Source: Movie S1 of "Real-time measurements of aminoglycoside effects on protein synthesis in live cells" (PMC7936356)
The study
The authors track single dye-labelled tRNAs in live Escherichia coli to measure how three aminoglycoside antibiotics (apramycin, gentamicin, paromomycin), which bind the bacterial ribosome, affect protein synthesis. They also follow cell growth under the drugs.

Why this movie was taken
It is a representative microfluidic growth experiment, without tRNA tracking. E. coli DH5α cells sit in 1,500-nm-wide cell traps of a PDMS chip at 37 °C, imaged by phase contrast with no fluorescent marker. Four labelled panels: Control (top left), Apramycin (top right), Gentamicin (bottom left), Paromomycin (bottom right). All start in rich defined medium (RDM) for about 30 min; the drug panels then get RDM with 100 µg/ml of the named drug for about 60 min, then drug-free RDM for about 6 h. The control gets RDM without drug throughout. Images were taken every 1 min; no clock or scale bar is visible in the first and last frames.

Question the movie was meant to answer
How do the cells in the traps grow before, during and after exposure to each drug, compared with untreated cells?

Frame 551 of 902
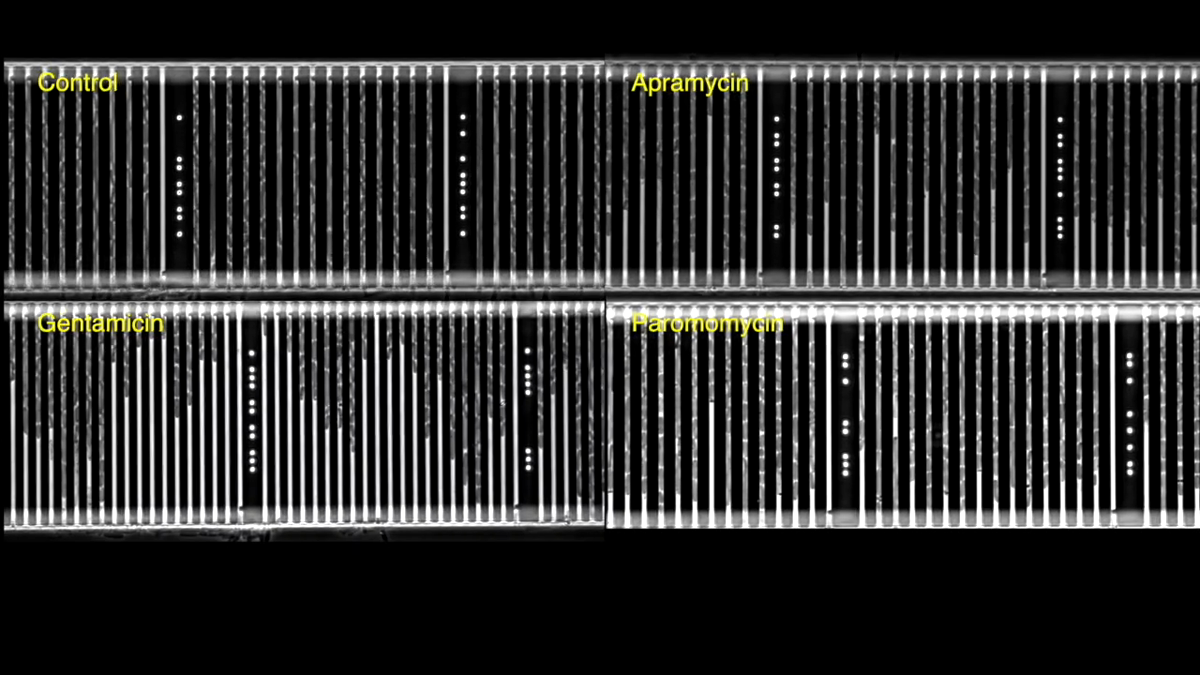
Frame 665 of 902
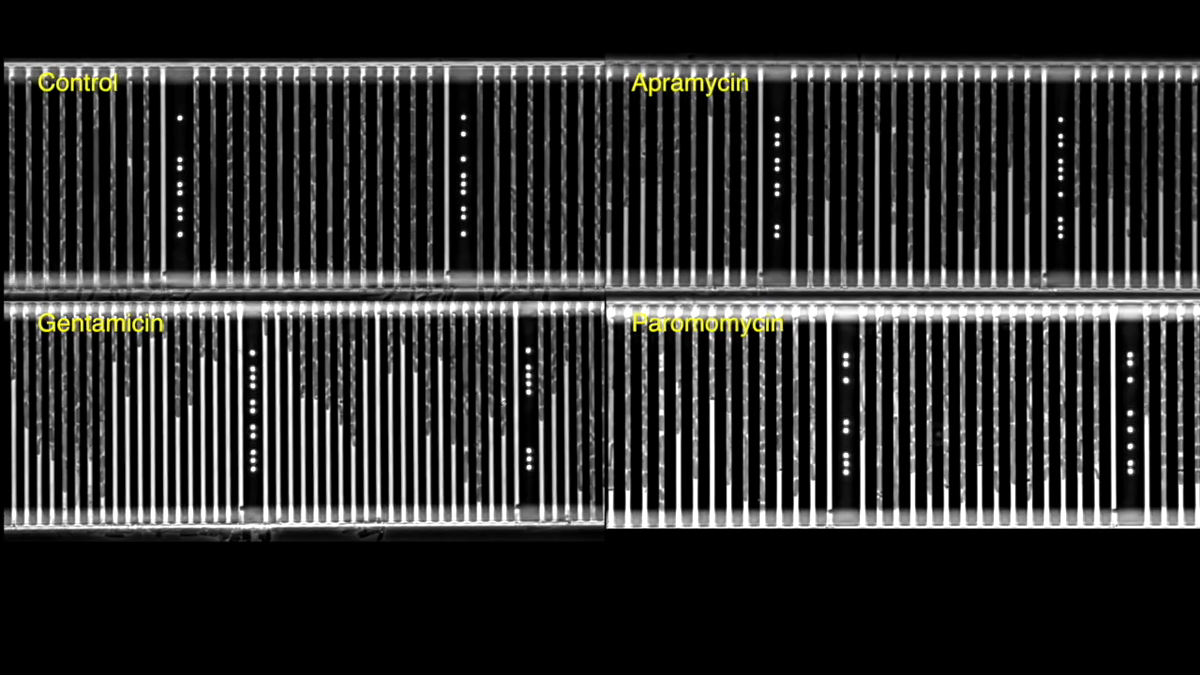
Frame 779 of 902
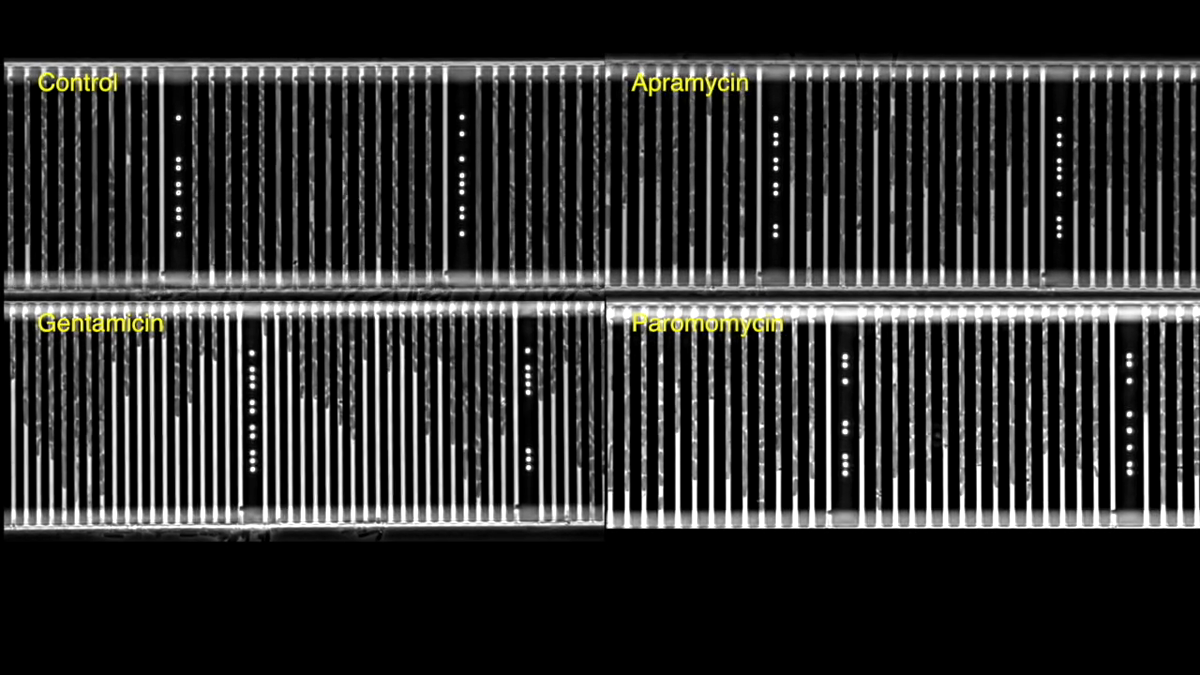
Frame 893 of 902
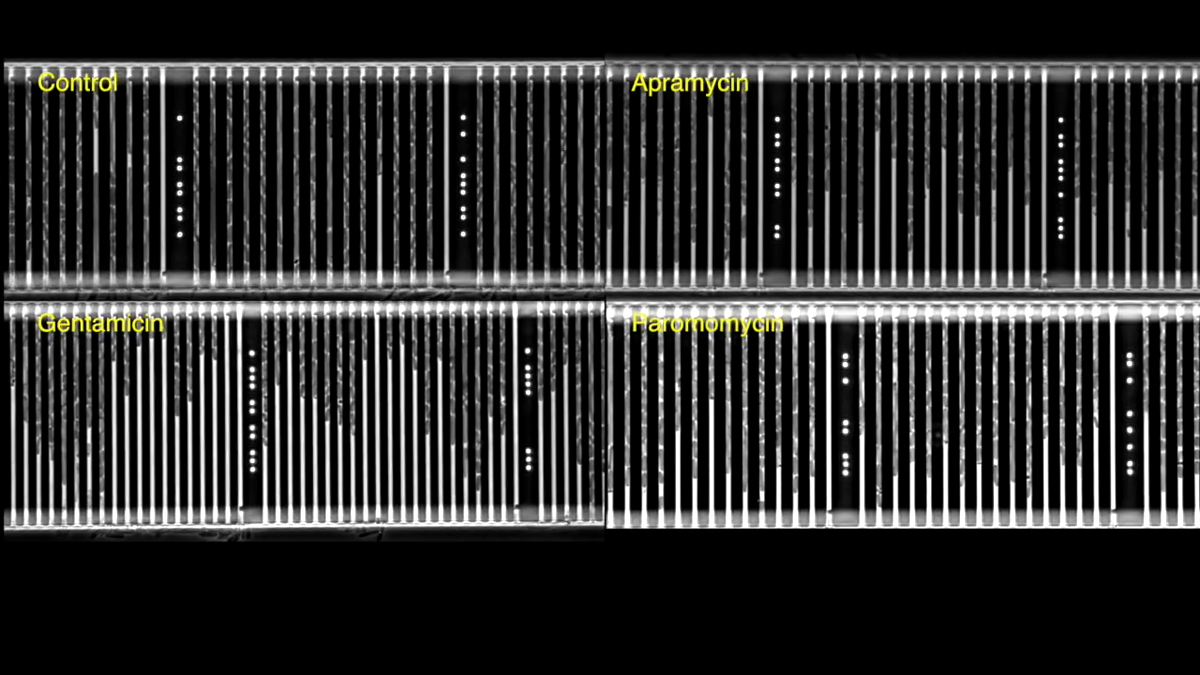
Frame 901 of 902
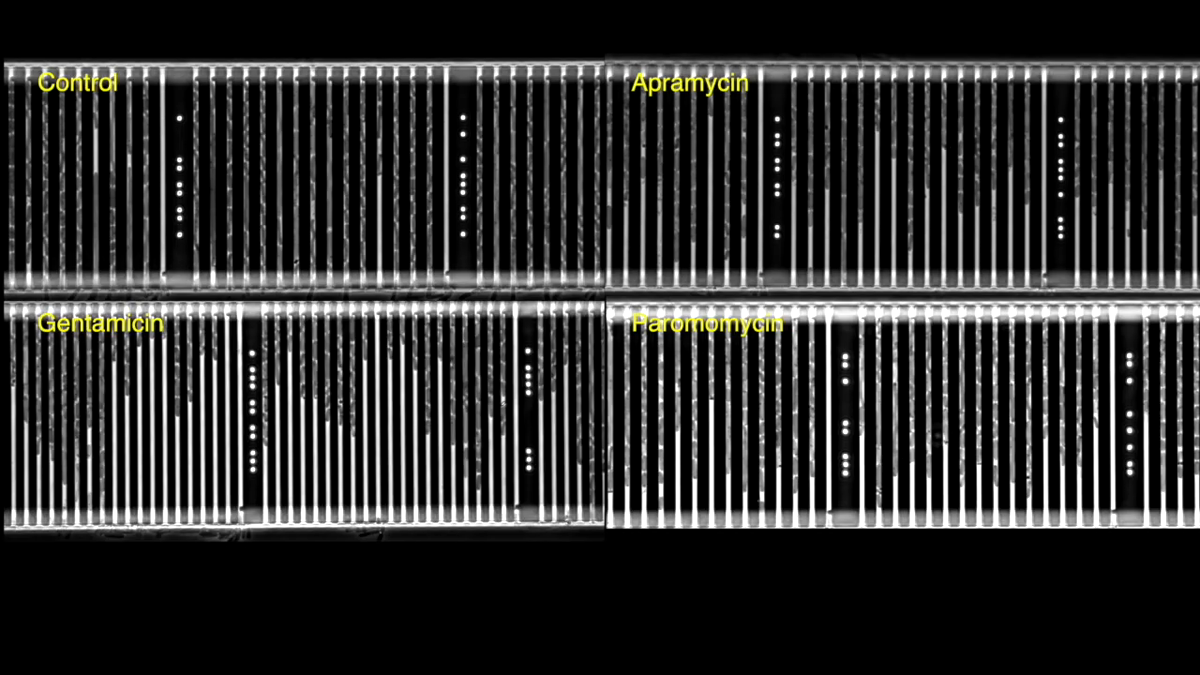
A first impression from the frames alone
Stalled untreated cells stay stalled even when free space opens beside them. Frames: an internal gap opens near frame 805 in one static control column and is still open at the end. Another static column loses about half its length near frame 875 and its new front then holds, although growth at the early pace would have lengthened it by about 8% over the last 8 frames. Inference: if wall friction or jamming alone held these cells, those next to the new space should extend into it. Their failure to do so points to a true growth stop, such as ageing, light damage, local starvation or a quiescent state, in medium that supports neighbouring lineages. The gap gives the stronger evidence because it lasts about 48 min at an assumed 30 s per frame; the cut column is followed only briefly.

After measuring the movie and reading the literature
Stalled untreated bacteria ignore newly opened space
In the drug-free control, all four traps whose bacteria had stopped moving and then had lasting empty space beside them (4 of 4) stayed unfilled for 47 to 204 minutes, while fresh cells in other traps of the same panel doubled in about 32 to 39 minutes; why they stopped was not tested.

What could not be tested comes first: the video has no viability marker, single cells are not resolved, and no column was released on purpose. The cause of the stall is inference.

What is seen is clear. In the drug-free panel, growing columns push cells steadily out of each trap. Some columns stop. A scan of all 32 filled traps found four static columns with lasting empty space, and 4 of 4 left it unfilled. In trap 94 a 41.7 px gap opens at frame 807 and is 44.5 px wide at the end, 47 min later. Trap 380, the reader's cut column, already had a clear edge that stood still for 83 min before the cut; its new edge then held for the last 13 min. Trap 130 keeps a gap for 135 min and trap 311 for 204 min. Fresh cells in other control traps, measured the same way, double in about 32-39 min.

Some measurements point the other way. The gaps in 130 and 311 narrow by 1-3 px for part of the time. Trap 27 advances late, after new cells seem to lodge. Traps 280 and 213 still crept outward after space appeared, but they had not yet stopped. Traps 478, 261 and 44 refill; jumps of 19-27 px per minute in 478, an empty trap in 261 and a changed cell pattern in 44 show reseeding, so they do not test stalled cells.

The reader's interpretation is partly supported. Column jamming alone explains poorly why even edge cells fail to lengthen, and in trap 94 the lower block slid about 42 px in a minute. But adhesion of individual cells and flow toward the closed end remain possible, and death, dormancy, ageing, pressure damage and light damage cannot be separated.

The nearest opened paper, PMC5938360, describes friction stalls and sudden ejections in narrow PDMS channels, with elongation back within minutes of release. What is left as new is the lack of such recovery in four columns.

The source paper says about 95% of control channels grew normally. Here 29 of 32 move near the mouth in the drug window but 18 of 32 at the end. None of Figs 1-5 or S1-S3 shows this experiment. The practical lesson is modest: untreated traps also stop during the six-hour recovery period, and a refilled trap need not mean recovered cells.

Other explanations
1. Friction or adhesion of each cell still blocks growth, about 20%. For: the upper piece of 94 and the remnant of 380 did not slide; PMC5938360 infers stronger contacts in channels that did not release. Against: the cell at a free edge carries no column load yet does not lengthen; wall contact itself was not measured.

2. Flow toward the closed end presses cells and hides growth, about 10%. For: edges creep inward in 130 and 311 and blocks jump inward in 27, 130 and 512. Against: fresh cells in 478 and 44 lengthen in similar traps, though local flow may differ.

3. Local starvation in plugged traps, about 7%. Against: the 380 edge faced an open path to the feeding channel for 83 min. The internal gaps in 94, 130 and 311 do not have this safeguard.

4. Stray drug in the control half, about 3%. Against: 311 was already static and 547 and 94 slow in frames 1-60, before drug; 18/32 traps still move at the end.

Illumination damage, ageing and pressure damage are versions of the best explanation and cannot be separated. Frozen frames: rejected, since neighbours move and panel differences stay large.

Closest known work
PMC5938360 (Yang et al. 2018; opened): nearest. Same: untreated E. coli in narrow PDMS channels slow, broaden and stop under friction, with sudden ejections. Differs: single-file 0.8 µm wide, 100 µm long channels, M9 medium, other strain; elongation resumed in under 6 min after 9 h of compression. Left as new: four static columns in rich medium that do not fill space for 47-204 min.

PMC4471898 (opened): E. coli squeezed for 3 h kept growing, and continued to grow and divide after release. Differs: sideways compression, no lasting arrest in the passages read.

PMC12802146, PMC11963536 (not opened; abstracts seen in search): ageing and damage slow growth or feed persistence; possible causes only.

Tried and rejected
Regrowth of stalled cells in 478, 261 and 44: rejected as reseeding. The 478 edge jumps 19-27 px per minute (42.5, 61.4, 88.0, 110.0 at 803-809); 261 is wholly empty at 197; 44 changes pattern between 469 and 477. Lysis as the origin of the x=94 gap: sliding fits better. Patch matching on smooth columns gave spurious shifts, so it was not used for strain; inner marks in 94 and 130 are also partly unstable. Scan hits in 113, 295, 330, 581 and the grey band in 280 are bright marks between cells or fixed features, judged from kymographs, not clear empty space. In 512 a dark cell vanishes at 849 and cells below move up about 20 px: closure by movement, not growth. Drug panels were not measured for gap filling.

